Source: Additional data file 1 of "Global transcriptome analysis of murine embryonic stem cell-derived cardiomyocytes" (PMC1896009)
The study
The authors made a transgenic mouse embryonic stem (ES) cell line (from CGR8, grown without feeder cells) in which the α-myosin heavy chain (α-MHC) promoter drives both puromycin resistance and EGFP, so that cardiomyocytes can be seen and selected. They grow the cells as embryoid bodies (EBs, hanging drop method) and compare gene expression in selected cells, unselected EBs and undifferentiated ES cells.

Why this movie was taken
It shows the unselected control, 15-day-old EBs kept without puromycin; a companion clip shows EBs given 4 µg/ml puromycin from day 8 to day 15. Single panel, 320 by 240 pixels, with one large EB and the edges of others. The view looks like transmitted light with a yellow-orange cast; the paper does not state the imaging mode for the clip. EGFP (green), if visible, would report α-MHC promoter activity. Overall brightness differs between the first and last frames, and the paper does not explain why. No scale bar or clock; frame interval and magnification are not stated (about 407 of 832 frames are distinct).

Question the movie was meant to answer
What do untreated EBs look like at day 15, and does any part of them move or show green signal, and if so where?

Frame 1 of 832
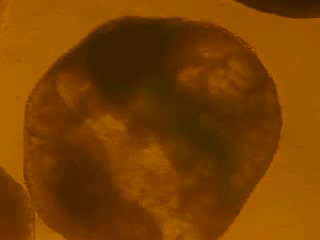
This embryoid body is a ball of differentiating mouse ES cells. By day 15 such aggregates usually hold derivatives of all three germ layers, with cardiomyocytes as a minority. In this line, cells that switch on the α-MHC promoter, a marker of cardiomyocyte commitment, make both EGFP and puromycin resistance. Without the drug, non-cardiac cells survive alongside them. In other EB cultures, cardiomyocytes coupled by gap junctions contract together: pacemaker-like cells depolarize spontaneously, calcium enters and is released from stores, and myofilaments shorten, tugging on passive neighbours. The movie can therefore show whether any part of this mixed tissue beats, and whether that part carries EGFP.

At this moment the body is large and intact, with a smooth, continuous outer boundary, probably an epithelial layer. Its interior is uneven: light is blocked by thick, compact tissue in one large mass near the margin and another on the opposite side, while paler patches between them probably mark thinner, looser tissue or fluid-filled cavities. A faint tint that could be EGFP runs from the larger dense mass through the centre toward the far flank, suggesting a local cardiomyocyte population, but thick tissue and the strong colour cast make this tentative. A single frame cannot reveal beating.

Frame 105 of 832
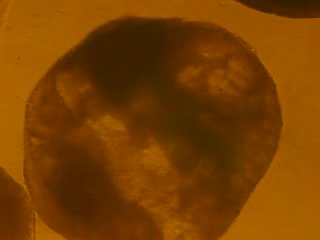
The embryoid body beats: four times in this interval, near frames 23, 51, 75 and 101, its tissue shifts within two to four frames and then eases back over about 12 to 16. A fast stroke with a slower recovery is what coupled cardiomyocytes produce as calcium rises and their myofilaments shorten, then calcium is cleared. Each stroke is small, less than 1% of the body's width, so the layout of dense masses and pale patches survives it. The margin at the far flank moves inward while the margin over the larger dense mass and the pale, partitioned tissue is pushed outward. The neighbouring body beyond that margin stays still, so this is the tissue's own movement rather than a shaken dish. The body is still relaxing from the fourth beat at the end.

The faint tint persists along the same band, from the larger dense mass through the centre to the far flank. That steadiness fits EGFP, a stable protein that would not be expected to change over a short recording. It still does not prove α-MHC promoter activity there, because pigment-like absorption by thick tissue remains possible.

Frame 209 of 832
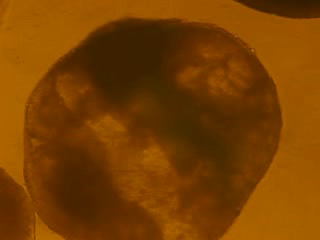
The embryoid body keeps beating, with four more contractions near frames 123, 149, 171 and 195, so its cardiomyocytes are firing repeatedly on their own. The spacing, about 22 to 26 frames, is fairly regular, as expected of a pacemaker-like source driving coupled cells. The partitions in the pale tissue beside the larger dense mass shift with each beat and return, but they are only part of a movement that involves the whole body. The far-flank edge moves inward at once and travels furthest; the margin over the larger mass and the pale tissue is pushed outward at nearly the same time. Tissue near the opposite mass follows about two frames later and moves roughly half as far.

That order suggests the pull arises on the side carrying the tinted band and reaches the opposite side through passive tissue. The band itself stays steady. If the tint is EGFP, the α-MHC-active cells lie where the movement is earliest and largest. The body is at rest between beats when the interval ends.

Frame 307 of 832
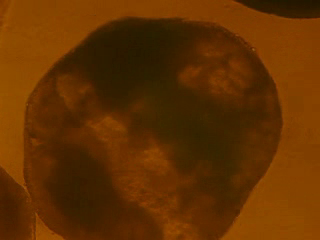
The embryoid body continues to contract, near frames 227, 255 and 285, and another stroke has just begun as the interval closes: the far-flank edge moves in and the margin over the larger dense mass moves out. The beats are now spaced by about 28 to 32 frames, a little wider than before, a variation common in spontaneously firing immature cardiomyocytes.

The tinted band from the larger mass through the centre to the far flank now stands out more broadly, but the medium and neighbouring bodies darken at the same time, progressively over roughly the last 20 frames. This fits a lowered lamp or exposure, not cells making more EGFP, which takes hours to accumulate.

The dimming is a useful test. Absorption by thick tissue should fade in proportion to the lamp, whereas EGFP emission, if separately excited, should persist and gain contrast. The band's prominence therefore favours a real α-MHC-active population there. However, the dense mass and a neighbouring body also shift slightly in hue, so a camera colour change could contribute.

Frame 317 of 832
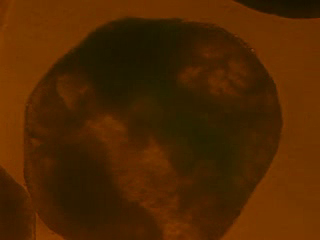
The embryoid body relaxes from a beat: the contraction under way when the interval opens eases off, and by about frame 315 the far-flank edge and the margin over the larger dense mass are back near their resting positions. The partitions in the pale tissue recoil with them even as they lose contrast. This recovery takes several times longer than the stroke, as expected of cardiomyocytes clearing calcium and stiff tissue springing back.

The transmitted light keeps falling meanwhile, as if a lamp were being turned down. Against this, the band from the larger mass through the centre to the far flank stands out more clearly with an EGFP-like hue, although it does not get brighter. The body therefore is not making more EGFP; an existing weak emission is probably being unmasked.

The dense mass on the opposite side is a useful comparison: it also blocks light, yet keeps the lamp's hue as the illumination drops. Thickness alone therefore explains the band poorly, which strengthens the case for a regional α-MHC-active population, with non-cardiac tissue around it as expected without puromycin. Camera colour processing in dark areas remains an alternative.

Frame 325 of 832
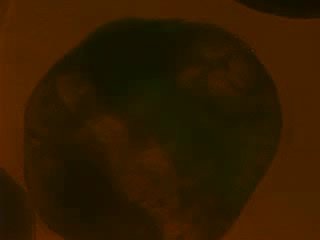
The embryoid body rests between beats while the transmitted light keeps falling: its margin keeps the outline it regained after the last contraction, so neither growth nor contraction accounts for the new appearance. What emerges is more of the probable EGFP pattern. The faint signal still occupies the centre and far flank, and it now also seems to reach the outer edge of the larger dense mass, while the opposite mass simply goes dark.

If this is EGFP, α-MHC-active cells are concentrated on one side of the body rather than scattered evenly. That would fit cardiomyocytes arising in local patches of mesoderm, as in other EB cultures, with the opposite mass mostly non-cardiac or too weakly expressing to detect. It also places the signal on the flank that moved first and furthest in the earlier beats. The signal's edges are uncertain, because coarse compression blocks now cut across it.

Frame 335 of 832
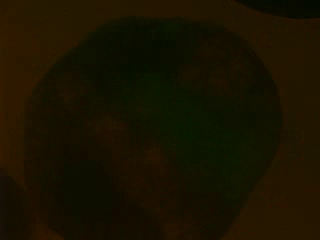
The embryoid body starts a new contraction at the very end of this interval: within two frames the far-flank edge draws in and the margin over the larger dense mass moves out, the same pattern as the earlier beats, while the neighbouring body beyond that margin stays put. Dimming alone would not move opposite edges in this coordinated way.

The regional signal now behaves more like light emitted by the tissue than light passing through it. As the lamp dims further, the pale, thin tissue loses most of its brightness, while the band through the centre and far flank fades much less and becomes the most distinct feature inside the body. This strengthens the case for EGFP, and so for cells with an active α-MHC promoter; the protein was probably there throughout.

The core of the larger dense mass stays nearly black between the central signal and a faint patch at its outer edge. I earlier described the band as starting in that mass, but the signal seems rather to border it. The core may be largely non-cardiac, or too thick for its emission to escape. The opposite mass and a neighbouring body also take on a slight tint as they darken, so camera colour processing still contributes.

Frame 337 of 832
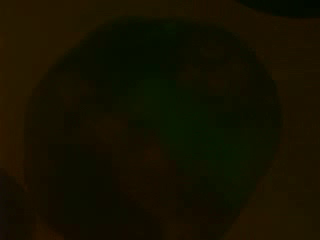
The embryoid body is held near the height of the beat that began just before: over these two frames the far-flank edge stays drawn in, and the slower side of the body, away from the probable EGFP, seems to follow. The light is now so low that the size of this movement is uncertain.

What improves is our view of where the probable EGFP lies. With the lamp nearly down, the signal forms one continuous swath from the inner border of the larger dense mass through the centre to the far flank, plus a small separate patch at that mass's outer edge. The pale, thin tissue on either side still shows the lamp's colour, as expected of cells that only transmit light. This suggests one coherent α-MHC-active territory, probably cardiomyocytes, beside non-cardiac tissue that has survived without puromycin.

I called the core of the larger mass nearly black, but it carries a weak tint when brightened. Because a neighbouring body has a similar tint, this could be low EGFP or camera colour processing.

The partitions in the pale tissue look sharper again, probably from image compression.

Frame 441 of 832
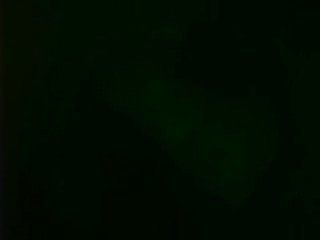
The embryoid body's EGFP-bearing tissue itself beats. In the dark, where almost only its own emission remains, the swath through the centre and far flank jerks toward the larger dense mass and eases back at least three times, near frames 387, 413 and 437. The direction and spacing match the beats seen under the lamp, so the contraction did not depend on a change of light, and the tissue with an active α-MHC promoter takes part in it. Cardiomyocytes in this territory are therefore the likely source. A further beat near frame 361 is probable but too faint to be sure of.

The transmitted light is gone within about 20 frames, while the swath persists with little change, so an existing protein pool is being unmasked rather than made. The swath resolves into two brighter foci toward the centre and one at the far flank, joined by weaker signal. Cardiomyocytes are probably denser, thicker or nearer the surface there. The patch at the larger mass's outer edge also persists, perhaps a second small cluster. The opposite mass and the pale tissue with the partitions are now dark, so the opposite mass's earlier tint was mostly not EGFP, and the movement of the partitions is more likely passive.

A small dark gap in the far-flank focus emerges late, but compression could produce it.

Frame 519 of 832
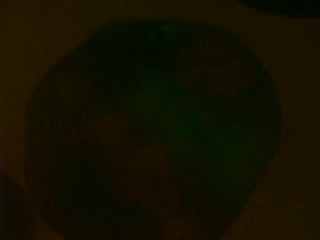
The embryoid body goes on beating through the darkest stretch: the EGFP swath shifts toward the larger dense mass and returns near frames 465 and 487, and a third contraction near frame 515 moves the whole outline as the lamp comes back. The α-MHC-active tissue and the transmitted-light tissue around it thus share one rhythm.

Apart from these small movements the swath and its foci keep their arrangement without obvious fading, as expected of a stable protein pool. The margin and pale patches reappear where they were, so the body has not visibly remodelled.

With both signals visible, the swath lies mainly in compact tissue between the pale areas, not in the thin tissue itself. This suggests a cohesive α-MHC-active territory, probably cardiomyocytes, bordered by non-cardiac tissue or cavities. The small separate patch persists at the larger mass's outer edge. A neighbouring body regains a tint although it did not glow in the dark, so the weak tint in that mass's core is not reliable evidence of EGFP.

The gap I noted in the far-flank focus varies in depth and is lost by the end, so it was probably compression.

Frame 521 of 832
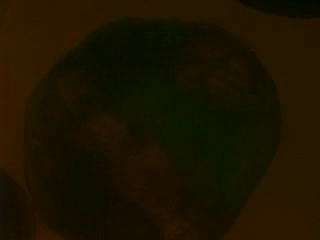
The embryoid body relaxes: over these two frames the far-flank edge and the pale tissue beside the larger dense mass recoil toward rest after the beat that came just before. So little time catches only this part of the cycle.

The transmitted light rises slightly. The α-MHC-active territory remains in the centre and far flank, but its probable EGFP signal stands out less as lamp light seeps through the tissue around it. This reverses the earlier unmasking, and the change is far too fast for cells to lose a stable protein, so the EGFP pool is probably unchanged.

The foci blend into a more even swath, and the small patch at the outer edge of the larger mass becomes fainter. Since added lamp light should not itself reduce emission, camera adjustment or image compression probably contributes, and this softening says little about how cardiomyocytes are arranged.

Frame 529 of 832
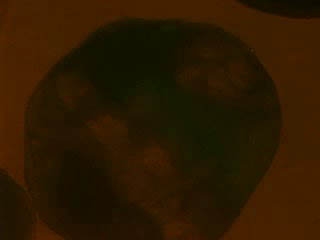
The embryoid body settles fully into rest after its last beat; the outer margin makes a small final recoil and then holds. Its thinner tissue again passes enough lamp light to compete with the probable EGFP emission, so the α-MHC-active territory is being masked rather than lost. The pale patches and their partitions beside the larger dense mass re-emerge steadily in their earlier places, which means the beats deform this tissue elastically and leave no lasting displacement.

The masking is uneven. Part of the central swath takes on the lamp's warm hue, whereas a faint EGFP-like tint remains at the larger mass's inner border and toward the far flank. The tissue in that central part is probably thinner or looser, or its cells hold less EGFP, although coarse compression blocks blur these boundaries. The opposite dense mass returns as a warm-hued shadow, as it looked while the lamp was falling. This reversal again fits compact tissue that mainly blocks light, with little detectable reporter.

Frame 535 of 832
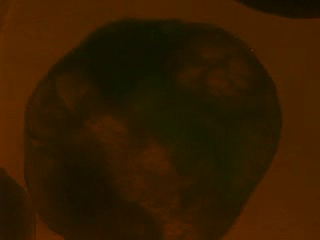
The embryoid body shows no contraction or remodelling here. The lamp brightens only slightly, and the main gain is a cleaner view of tissue that was already there. The partitions in the pale tissue beside the larger dense mass seem to rearrange at first, then hold that pattern to the end. A heartbeat-like twitch would relax back, and the coarse compression blocks clear at the same moment, so this is not evidence of beating. The outer margin and the neighbouring bodies also stay in place.

The probable EGFP territory is still faintly continuous from the inner border of the larger mass through the centre to the far flank. The central part that looked warm-hued in my last note regains some of the tint, so its apparent thinness or lower EGFP was probably a compression effect. The α-MHC-active cells therefore still look like one coherent population, while the opposite dense mass stays brownish, with little detectable reporter.

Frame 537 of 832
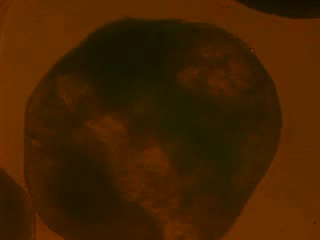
The embryoid body's tissue stays in place while the lamp rises by a small step over these two frames, so the new appearance reflects light passing through cells rather than contraction or loss of EGFP. The outer margin and neighbouring bodies hold position. The partitions in the pale tissue beside the larger dense mass gain contrast, but they do so as the light jumps and blocky compression appears, so this is not a beat.

The extra light separates the dense regions a little further. The core of the larger mass shifts from a faint EGFP-like tint toward brown, like the opposite mass, which supports my doubt that its tint was reporter; it is probably compact tissue that mainly absorbs light. The centre and far flank keep a weak tint, still consistent with a stable EGFP pool in α-MHC-active cells that is being masked again. The patch at the larger mass's outer edge is now barely distinguishable.

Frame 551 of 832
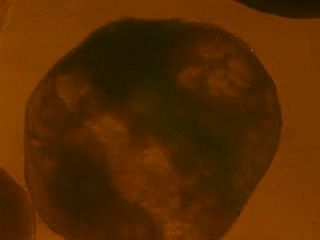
The embryoid body beats once here, near frame 541: the far-flank edge draws in, the margin over the larger dense mass moves out and the partitions beside that mass shift, then all ease back by the end while the neighbouring body beyond that margin stays put. The rhythm seen before and during the dark stretch therefore continues.

The lamp keeps rising gradually, so the cells are being lit through more strongly rather than losing EGFP. The added light separates tissue by how much it transmits. A warm-hued rim appears between the far-flank signal and the outer margin, suggesting that the probable α-MHC-active territory lies inside a thinner or looser outer layer with little detectable reporter. Within the territory, the tint is now patchy, clearest just below the larger mass and toward the far flank. Because it looked continuous in the dark, these gaps probably reflect masking by lamp light, not separate cardiomyocyte clusters. A trace of tint still marks the larger mass's outer edge, so that small patch is not lost.

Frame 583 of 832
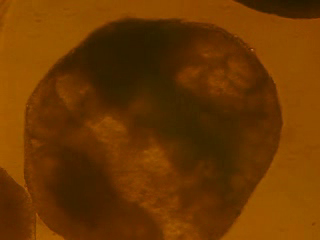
The embryoid body contracts once more, near frame 573, about 32 frames after the previous beat, and relaxes fully before the interval ends. The pattern is unchanged: the far-flank edge moves in, the margin over the larger dense mass moves out, and the pale partitions are carried along.

The lamp rises steadily, so the change in hue reflects more light crossing the tissue, not cells losing EGFP. The two kinds of dense tissue now separate more clearly. The core of the larger mass takes on the same hue as the opposite mass, as expected of compact tissue that mainly absorbs light, while an EGFP-like tint persists from its inner border through the centre to the far flank. Because this tint looks more continuous than the patches in my last note, although the lamp is brighter, those gaps probably owed more to compression than to masking, and one coherent α-MHC-active territory remains the better reading. The small patch at the larger mass's outer edge can no longer be told from the tissue around it, probably because its weak emission is now swamped.

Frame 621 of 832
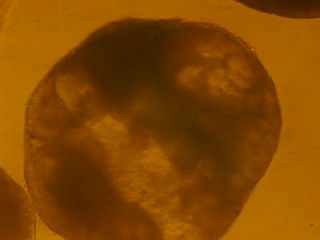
The embryoid body beats near frame 597 and begins another contraction as the interval closes. At the end the far-flank edge has started inward and the margin over the larger dense mass outward, and the partitions in the pale tissue are being carried with them, while the tissue by the opposite mass has not yet joined in. That lag again fits a pull that arises on the α-MHC-active side and spreads through passive tissue.

The α-MHC-active territory is being masked further as the lamp keeps rising; its cells are probably keeping their EGFP, since a stable protein would not disappear this quickly. Only a weak tint now runs from the inner border of the larger mass through the centre to the far flank, while the core of that mass and the opposite mass both plainly show only the lamp's hue. That residual contrast between similarly dark tissues still favours a regional reporter signal over thickness alone.

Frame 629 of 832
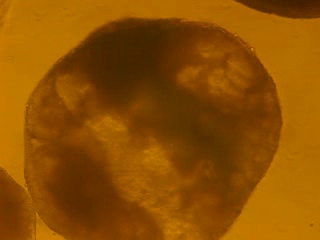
The embryoid body completes the contraction that had just begun: movement peaks near frame 625, when the opposite side is drawn along too, and the tissue is part-way through relaxing at the end. This beat is weaker and rises more slowly than most, so the force or the synchrony of the cardiomyocytes varies from beat to beat.

The lamp rises a little further, and the added light thins the probable EGFP signal to a dull swath through the centre and far flank, still in its earlier place, as a stable protein pool in α-MHC-active cells would be. The core of the larger mass, which I said plainly showed only the lamp's hue, looks slightly more EGFP-like than the opposite mass. Weak reporter there is possible, but compression blocks cross it during this interval and it gave little signal in the dark, so I would not count it as cardiac.

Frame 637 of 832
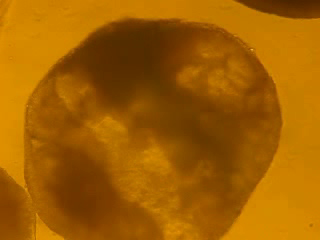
The embryoid body finishes relaxing: the far-flank edge, the margin over the larger dense mass and the partitions in the pale tissue drift back to their resting positions by about frame 637, while the neighbouring body beyond that margin stays put. The blur over the partitions at the end comes with coarse compression blocks and adds nothing to this.

The lamp brightens in steps, sending more light through the same tissue. The core of the larger mass loses the slight EGFP-like tint I noted last time and now matches the opposite mass more closely. This weakens the case for reporter there and fits compact tissue that mainly absorbs light. A muted tint still runs through the centre and far flank, as expected if α-MHC-active cells keep a stable EGFP pool that the lamp is increasingly swamping.

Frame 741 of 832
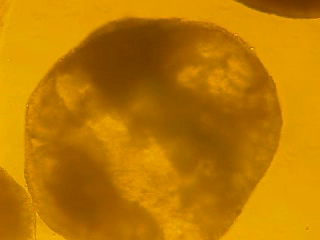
The embryoid body beats four times in this interval, near frames 649, 677, 707 and 739, and is easing back from the fourth as it ends. The lamp brightens early and then levels off, and under this steady light the contractions are plain: the far-flank edge moves in first, the margin over the larger dense mass and the pale lobes beside it are pushed outward, and the tissue near the opposite mass follows about two frames later with a smaller excursion. The neighbouring body beyond that margin does not share the movement. The lobes change spacing because they are carried and deformed by the beat, so they need not contain contracting cells themselves. The spacing of about 28 to 32 frames shows a spontaneous rhythm that is roughly, not strictly, regular.

The fuller light reveals a thin, granular, more translucent layer just inside the margin, in keeping with the epithelial covering I suggested at the start. Only a trace of tint remains in the centre and far flank, as expected if the lamp swamps a stable EGFP pool. Both dense masses now look similarly dark and share the lamp's hue.

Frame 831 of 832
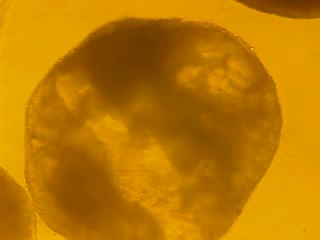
The embryoid body is still beating at the end. Contractions near frames 763, 789 and 825 again draw the far-flank edge inward and push the pale lobes and the margin over the larger dense mass outward, and the last frame catches the body part-way through relaxing. The lamp is steady, so light cannot explain these cycles; the whole field also jitters slightly a few times here, neighbours included, but those shifts are smaller and do not follow the beat.

A trace of tint persists from the inner border of the larger mass through the centre to the far flank, where the signal stood out in the dark. Taken together, the movie supports one regional α-MHC-active population within largely non-cardiac tissue, as expected without puromycin. The movement is earliest and largest along this territory's flank and the adjoining margin, and the glowing tissue itself moved in the dark, so its cardiomyocytes probably drive the beat and the pale partitions and the opposite mass are dragged.

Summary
This day-15 embryoid body is a mixed tissue derived from mouse ES cells, and it beats spontaneously from start to end. Cells that switch on the α-MHC promoter, mainly cardiomyocytes, make EGFP, while non-cardiac cells survive because no puromycin removes them. Thirty contractions can be followed, from about frame 23 to 825, and one more near 361 is probable. They are 22 to 36 frames apart, about 27 on average. Each shortens within two to four frames and relaxes over about 12 to 16. The excursion is under 1% of the body's width, so it is easily missed by eye, and the body shows no growth or lasting remodelling.

Illumination changed independently of the beat. The transmitted light fell from about frame 289 and was gone by about 355; it returned from about 503 and levelled off, above its starting level, by about 665. In the dark an emission stood out from the inner border of the larger dense mass through the centre to the far flank. EGFP is stable and slow to accumulate, so cells probably held a constant pool throughout.

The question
The untreated body is large, intact and mixed, with compact opaque masses, paler thin or cavity-like regions and a continuous margin.

It moves. At each beat the far-flank edge draws inward and the margin over the larger mass, with the pale lobes beside it, is pushed outward. Tissue near the opposite mass follows about two frames later and moves about half as far. The neighbouring body beyond the larger mass does not share the movement; the one touching the opposite side is only nudged. The frame interval is not stated, so no rate per minute can be given; if the clip plays in real time at 25 to 30 frames per second, it would be about one beat per second.

Probable EGFP is regional: it occupies the centre and far flank, with a small patch at the larger mass's outer edge, best seen in frames 337–521. The glowing swath itself shifts with the beat (near 387, 413, 437, 465 and 487). Camera processing and the lack of a separate fluorescence channel leave some doubt about the weakest signal.

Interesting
First, the movement is earliest and largest on the α-MHC-active side, and the glowing tissue moves with it. The simplest reading is that this territory drives the beat and drags the rest. I am confident of the beating, and moderately confident of its source, because a two-frame lag is close to the sampling limit and could be mechanical. Fast imaging with a calcium reporter under constant light, before and after blebbistatin, would separate cells that fire from cells that are pulled.

Second, the rhythm persists through bright and dark stretches but its spacing and strength vary; the beat near frame 625 is weak and slow to rise. Immature pacemaking or imperfect coupling could cause this. Longer recordings with a known frame rate, and with a gap-junction blocker, would tell.

Third, the probable α-MHC-active cells form one connected territory rather than a scatter, while the opposite dense mass emits little. The territory could descend from a local mesodermal patch or have been gathered by sorting; the mass may be non-cardiac tissue, a poorly oxygenated core, or too thick for its light to escape. I am fairly confident of the pattern, but not of its origin. Mosaic lineage labelling from before EGFP onset, and sections stained for EGFP, cardiac troponin, hypoxia and cleaved caspase-3, would separate these.

